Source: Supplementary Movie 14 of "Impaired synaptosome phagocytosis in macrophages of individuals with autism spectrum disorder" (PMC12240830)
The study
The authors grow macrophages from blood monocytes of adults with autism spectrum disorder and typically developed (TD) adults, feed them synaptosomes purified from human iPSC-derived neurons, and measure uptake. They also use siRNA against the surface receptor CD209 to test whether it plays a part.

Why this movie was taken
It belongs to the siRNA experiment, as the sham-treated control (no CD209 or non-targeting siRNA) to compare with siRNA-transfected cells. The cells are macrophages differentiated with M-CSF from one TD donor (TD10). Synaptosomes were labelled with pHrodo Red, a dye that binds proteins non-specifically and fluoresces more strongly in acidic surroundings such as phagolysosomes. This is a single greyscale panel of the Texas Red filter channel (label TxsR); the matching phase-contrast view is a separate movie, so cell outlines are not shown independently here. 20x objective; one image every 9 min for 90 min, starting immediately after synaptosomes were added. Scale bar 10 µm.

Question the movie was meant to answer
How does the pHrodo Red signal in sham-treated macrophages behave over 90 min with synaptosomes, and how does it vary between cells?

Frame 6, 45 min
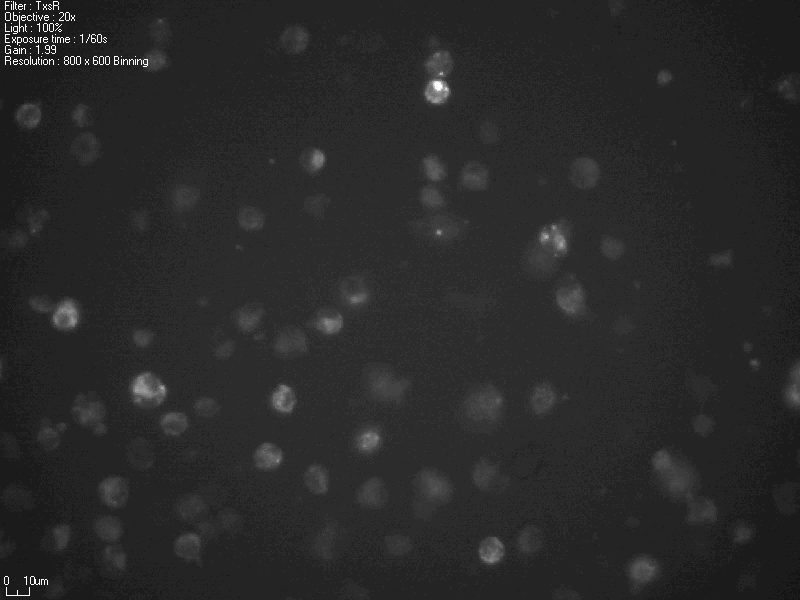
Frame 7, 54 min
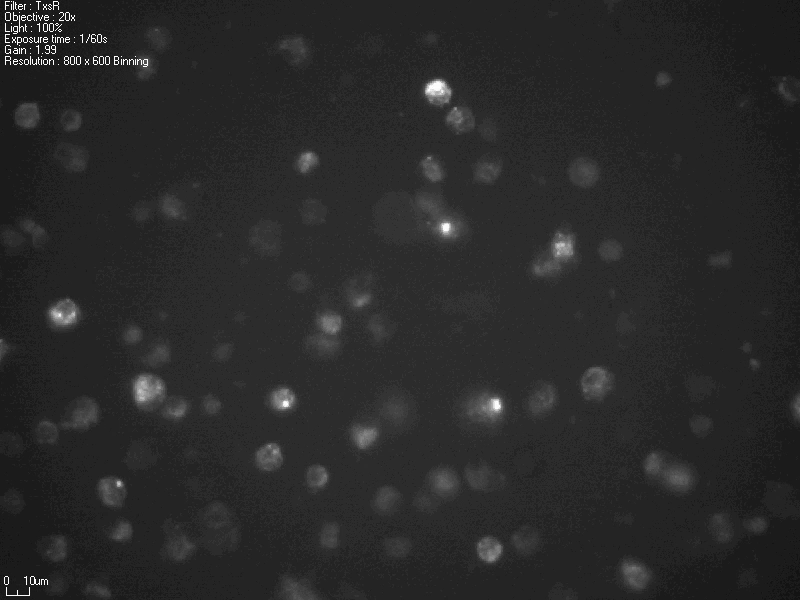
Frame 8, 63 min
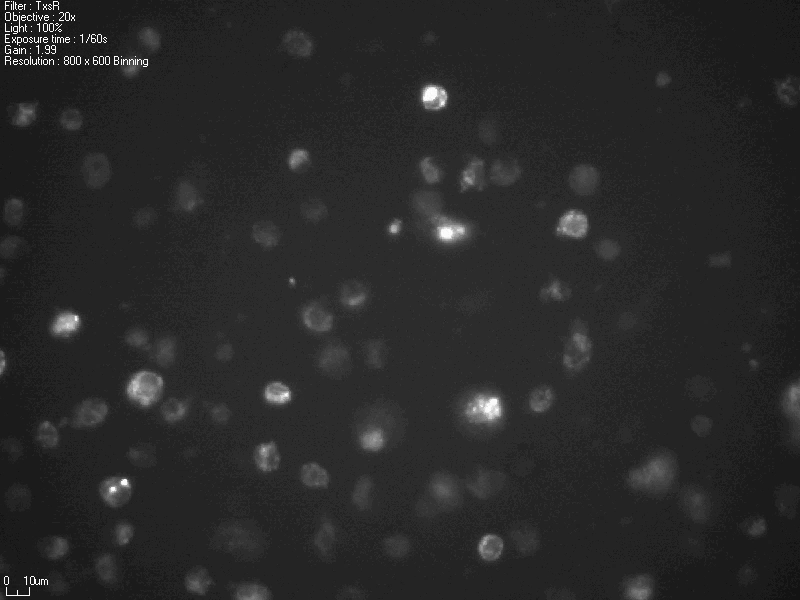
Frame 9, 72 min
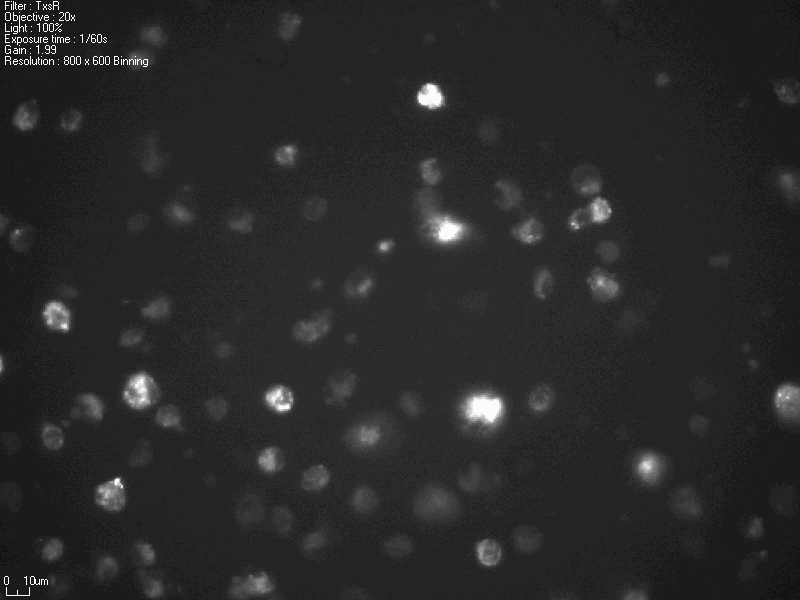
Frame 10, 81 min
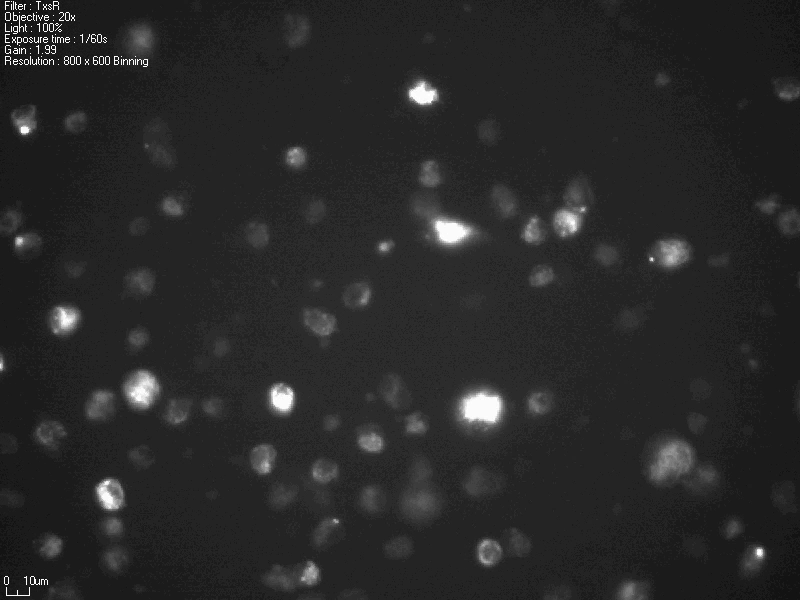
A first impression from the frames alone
Macrophages appear to load by 'ignition': one acidified focus first, then most of the body within about 10-30 min. Seen: two faint macrophages show a weak spot at 45 min, one intense focus at 54 min, more foci or granules at 63 min, and near-saturated masses by 72-81 min. The lower-left macrophage follows a similar course later (small focus at 54, two strong foci at 63, bright mass at 81-90 min), and the left-of-centre cell also goes from a spot at 54 min to a nearly filled body by 81-90 min. The order therefore recurs beyond the two cells in the summary. Known: pHrodo reports uptake and acidification together, and phagosomes normally acidify over minutes to tens of minutes. Inference: a first mature phagosome may precede faster uptake or faster maturation of cargo already inside, giving a switch-like rise rather than steady accumulation. Clustering, rounding or focus shifts could exaggerate the jump, and the camera ceiling hides its end.

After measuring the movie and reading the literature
Three macrophages brighten late from one dominant spot
In three of four chosen macrophages, one dominant bright spot appears at about 45-54 minutes and separate bright granules then fill the cell within about 20-35 minutes, but most first spots in the movie are not followed by such a jump (7 of 12 cells gained under half), and whether the spot triggers anything is untested.

What cannot be settled comes first. Whether a first bright spot causes a macrophage to load faster needs a pH-insensitive label or a block applied after the spot appears. Neither exists in these files, so the trigger idea is untested.

What is seen is sound but narrow. Of four cells named by the first reader, all brighten steeply after about 45-54 min and three show one dominant focus first. The broad cell gained about 5k units per frame until 45 min, then 39k, 62k and 77k. It held no granule at 36 min, one weak spot at 45, an intense double spot with weaker ones at 54, and eleven granules at 63. The spread cell and the lower-left cell are similar. The left-of-centre cell was already granular at 36 min and does not fit.

Drift is small, and the broad cell's phase outline is unchanged. Its wide-aperture total rises about nine-fold from 45 to 90 min, so refocusing and contraction do not explain it. Camera saturation makes the solid masses and hides the end of the rise.

It is not how every cell loads. Here 2 of 12 first-focus events were followed by doubling in 18 min and 7 gained under half; across four movies, 13 and 24 of 44. A large cell at the left carried foci yet rose steadily.

Some results favour the first reader. First-focus cells outgained equally bright cells at the same time in 25 of 35 pairs (p=0.0016), and the strongest foci here beat onset-matched controls in 7 of 7. Focus contrast predicts weakly in this movie (0.16, interval touching zero) but clearly in Movies 10 and 4. Pre/post slopes were not significant in any movie. A focus may therefore mark a fast-loading cell; that it drives loading does not follow, since a fast loader would show its first spot early.

The likeliest account is staggered, unequal uptake seen through a dye that stays dim until compartments acidify. Synchronous acidification of stored cargo is a live rival.

By eye, similar sequences occur in Movies 12 and 4 and not clearly in Movie 10.

The source paper's assay text, Figs 1 and 3 and movie legends give endpoint ratios and no single-cell course; supplementary figure PDFs were not opened. The nearest study, feeding beads serially to single macrophages, found a rate independent of previous engulfment. What remains new is a description: spot, then granules, in three of four chosen human macrophages fed synaptosomes.

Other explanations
1. True ignition: first mature phagosome speeds later uptake or maturation (about 10%). For: 7-15 fold steeper slope in 1 cell; positive focus coefficient in 4 of 4 movies, interval clear of zero in 2; all 7 strong-focus (>90) events here exceed controls matched at onset (p=0.016). Against: 13 of 44 events double; no perturbation; the nearest direct feeding test found no history dependence (PMC9862770).
2. Synchronous acidification of cargo already inside, without extra uptake (about 17%). For: the broad cell is diffusely labelled before 45 min and 11 granules appear by 63 min with flat phase area. Against: nothing decisive; one pH-sensitive channel cannot test it.
3. Refocusing, contraction or clustering of existing signal as main cause (about 3%). Against: 8.9-fold rise in a wide fixed aperture at 45-90 min, flat phase area (broad cell only), small drift.
4. Saturation and glare as whole cause (about 5%). They explain the solid final mass and plateau, not the separate granules at 54-63 min.

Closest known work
Nearest, opened by keyword passages: PMC9862770. Single macrophages fed beads one by one or in flow show constant intervals and no change of rate with history until capacity. Same: serial loading of single macrophages over about two hours. Differs: opsonised beads, direct counts, no pHrodo. It argues against ignition. Left as new: only the spot-then-granules order of pHrodo synaptosome signal in 3 of 4 chosen human macrophages; no mechanism.
Others opened in part: PMC4622648, one mouse macrophage engulfing five opsonised tumour cells in about 800 s, burst-like uptake in bright field. PMC5012892, pHrodo bioparticle population kinetics; bafilomycin abolishes signal. PMC12274743, pHrodo synaptosomes in murine microglia, separating engulfment from degradation. PMC10456865, bulk pHrodo bead acidification. PMC9589029, fungal uptake by live video, with a cargo-dependent lag phase.
Not opened, abstract only: PMC4912690, corpse engulfment primes later inflammatory response in Drosophila macrophages.

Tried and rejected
All tests, both ways:
- Refocusing, rounding, clustering: rejected for the broad cell by wide-aperture total, drift and phase area; phase area was not measured for the other three.
- Pre/post slope at first focus: this movie 8 of 11 steeper, p=0.083; Movie 12 6 of 8, p=0.20; Movie 4 7 of 12, p=0.077; Movie 10 4 of 9, p=1.0. None significant; some tracks merge.
- Matching on total, focus v no focus: 12 of 23 here, 17 of 30 Movie 12, 20 of 35 Movie 4, 37 of 52 Movie 10.
- Matching on prior total and time (>40): 9 of 11 here, 5 of 8 Movie 12, 3 of 5 Movie 10, 8 of 11 Movie 4; pooled 25 of 35, p=0.0016; >60 pooled 22 of 28, p=0.0009. This goes against my reading.
- Matching on total at onset: >40 here 4 of 8, p=0.55, pooled 24 of 35, p=0.0088; >60 pooled 21 of 32, p=0.089; >90 here 7 of 7, p=0.016.
- The script of a check crashed at contrast 90 after two movies; Movies 10 and 4 lack that result.
- Apparent absence in CD209-siRNA cells: not claimed. One field, different starting background, focus coefficient 0.50.

